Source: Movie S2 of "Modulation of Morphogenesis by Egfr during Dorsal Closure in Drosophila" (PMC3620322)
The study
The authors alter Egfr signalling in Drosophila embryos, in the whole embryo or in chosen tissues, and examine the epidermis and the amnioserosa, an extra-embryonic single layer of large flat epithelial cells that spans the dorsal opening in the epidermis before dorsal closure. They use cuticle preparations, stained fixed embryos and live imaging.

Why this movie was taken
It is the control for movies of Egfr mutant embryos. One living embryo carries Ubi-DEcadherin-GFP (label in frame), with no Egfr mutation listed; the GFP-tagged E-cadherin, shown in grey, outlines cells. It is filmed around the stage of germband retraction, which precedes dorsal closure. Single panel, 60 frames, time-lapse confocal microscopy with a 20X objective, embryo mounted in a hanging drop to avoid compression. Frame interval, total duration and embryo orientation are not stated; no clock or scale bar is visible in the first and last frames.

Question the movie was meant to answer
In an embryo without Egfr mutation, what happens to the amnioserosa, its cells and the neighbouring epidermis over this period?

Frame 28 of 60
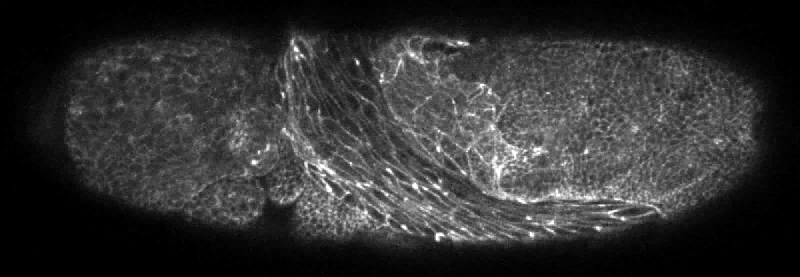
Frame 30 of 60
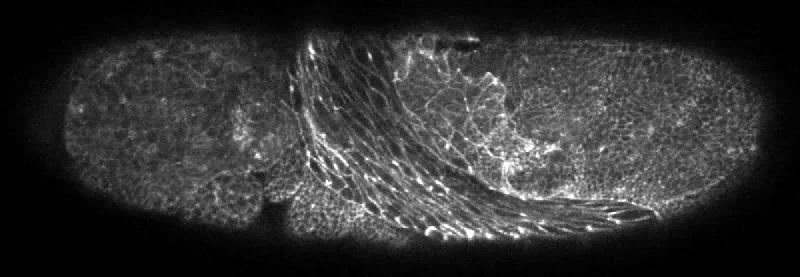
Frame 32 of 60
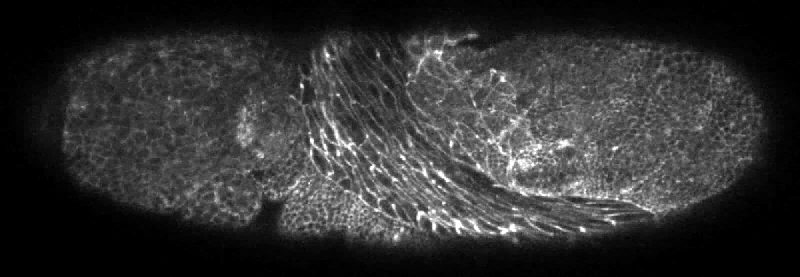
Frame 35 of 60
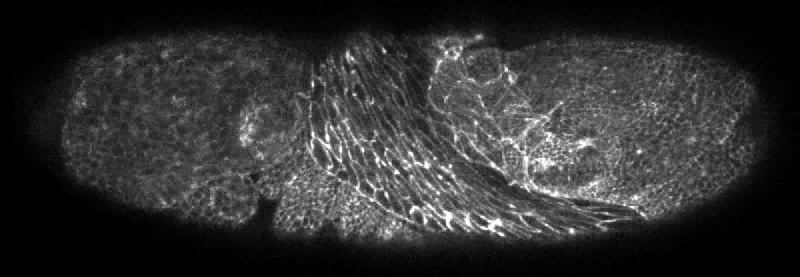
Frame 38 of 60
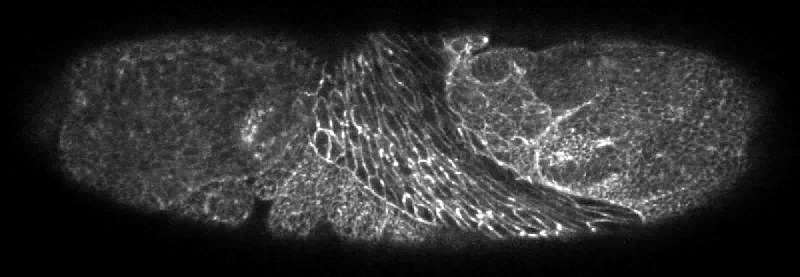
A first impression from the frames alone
Amnioserosa cells near the flank border turn from parallel to steeply inclined to that border. Seen: around frames 25 to 31 the spindle cells run nearly along the outer edge of the sheet. By frames 46 to 60 many shortened cells beside the smooth border have long axes and bright junctions standing at a steep angle to it. Inference: simple relaxation from stretch would predict rounding, not a new axis, so the border may be shortening along its length or the cells may be rotating or being pulled dorsoventrally. Established: in dorsal closure amnioserosa cells are typically elongated mediolaterally, so this could be the first appearance of that orientation, before retraction ends.

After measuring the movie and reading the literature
Stretched back cells swing away from tissue edge
In one fly embryo filmed as its tail pulled back, long cells near one edge of the sheet covering its back swung from lying along that edge to a steep, slanted angle, while the edge shortened and the inner cells slid tailward; which of these movements causes the swing was not tested.

What could not be tested comes first: the cause of the turning, and whether it repeats. One embryo shows it; none of five other movies covers the step with an intact sheet.

Before retraction the amnioserosa is a horseshoe of aligned spindle cells. As it opens here, cells beside the anterior flank epidermis change their angle to that border. Junctions lie along it at frame 28, at 39 degrees by frame 38, about 50 by frames 42-52 and 56 at frame 60, with at most 2 degrees due to curvature correction. By cell shape, 0 of 16 cells exceed 45 degrees at frame 31 and about 18 of 33 at frame 60. So many are steep, but nearly half are not, and the typical cell is oblique.

Only four cells could be followed through the turn. All four turned their own axis by 24-40 degrees while the border beside them turned between -12 and +3. For these cells, the first reader's refutations fail: the border did not turn instead, and they were not replaced. Three of them are neighbours. Among all 13 longer tracks, seven, all starting at frames 35-43, turned 12 degrees or less, and two ended nearer the border direction. The claim is therefore kept to the anterior flank, mostly frames 28-42.

Two tissue movements accompany the turn. A material stretch of border shortens from 195 to 131 pixels, as the reader suspected, and the adjoining epidermis shortens with it. Inner amnioserosa rows also slide posteriorly relative to the border; this shear is stronger than the epidermis shows in all six fits, and cell centroids confirm its sign for frames 43-60. Whether shear is needed is less clear. From frame 31, shortening without shear predicts too little turning, and adding shear lowers the mean error only from about 19 to 14 degrees, with one of four cells within 5 degrees. From frame 38, shear overshoots and the no-shear prediction is better. Passive ellipses fail outright. Largely passive unfolding is my preferred explanation, at about 55%; active pulling or cell-autonomous change remains open. Long-tracked cells stayed elongated while turning, though the population partly rounded.

Two later wild-type movies start with steep border cells on three of four flanks (58-66 degrees) and 43 on the fourth; without a null this is weak support.

The source paper calls the process 'unfolding'. The nearest opened paper describes the starting alignment; a tracking study covers dorsal closure only. Retraction-mechanics papers were unreadable, so only the measured time course is offered as new, at low confidence.

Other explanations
1) Border turns, cells keep their axis: rejected for the 4 of 4 long tracks (border -12 to +3, cells +24 to +40). At population level border direction falls 39 -> 24 deg, so contributes some. In track 240 the border turned +14 and the cell 0.
2) Different cells enter view: rejected for those 4 cells; it does change the population sampled, since late traces extend further posterior.
3) Foreshortening: cylinder correction changes angles by at most 2 deg; the true 3D surface was not available.
4) Border shortening without shear: live (about 20%). Too weak from frame 31 (34 deg from a 20 deg start), but better than the shear model for three border cells from frame 38.
5) Active dorsoventral pulling, or cell-autonomous rotation or shape change: untested, about 20%; deviation from the affine predictions leaves room for it.
6) Rounding then re-elongating on a new axis: unlikely (about 5%) in the 4 long tracks, where sampled aspect ratios during frames 30-45 are 1.6-3.2. Partial rounding does occur: population aspect 2.5 -> 1.75, and cell 114 drops to 1.3-1.4 near the end.

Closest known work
Nearest opened: PMC11234378 (passages). Same: wild-type amnioserosa as a horseshoe of aligned spindle cells, alignment linked to later retraction. Different: passages read do not follow cell angle to the flank border during retraction. PMC10775355 (passages): tracks amnioserosa cell orientation, but in dorsal closure, and leaves retraction for future study. PMC9574642 (passages): review; lateral amnioserosa pulls on the crook of the germ band. PMC9553006 (passages): closure only. PMC3208594 (opened, no match). Left as new: only the measured time course of the angle and the border/shear measurements in one embryo. PMC3856716, PMC6626845 and PMC4020184, on retraction mechanics, could not be opened and may already contain it.

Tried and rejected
Tracking: 51 starting cells, 16 tracks of at least 15 frames, 4 spanning the turn. Track 104 (39->123 deg at aspect about 1.4) not relied on. Whole-border and mid-epidermal fits from frame 31 unstable near the limb (residuals 4.5-7.1 px). Passive-ellipse prediction failed; passive-line prediction succeeds in 1 of 4 cells. My earlier 75% for the shear explanation was too high and is lowered. Not run: randomised null for cell angles, shape tracking in S5, 3D or multi-embryo repeat. Searches for retraction-mechanics papers failed.

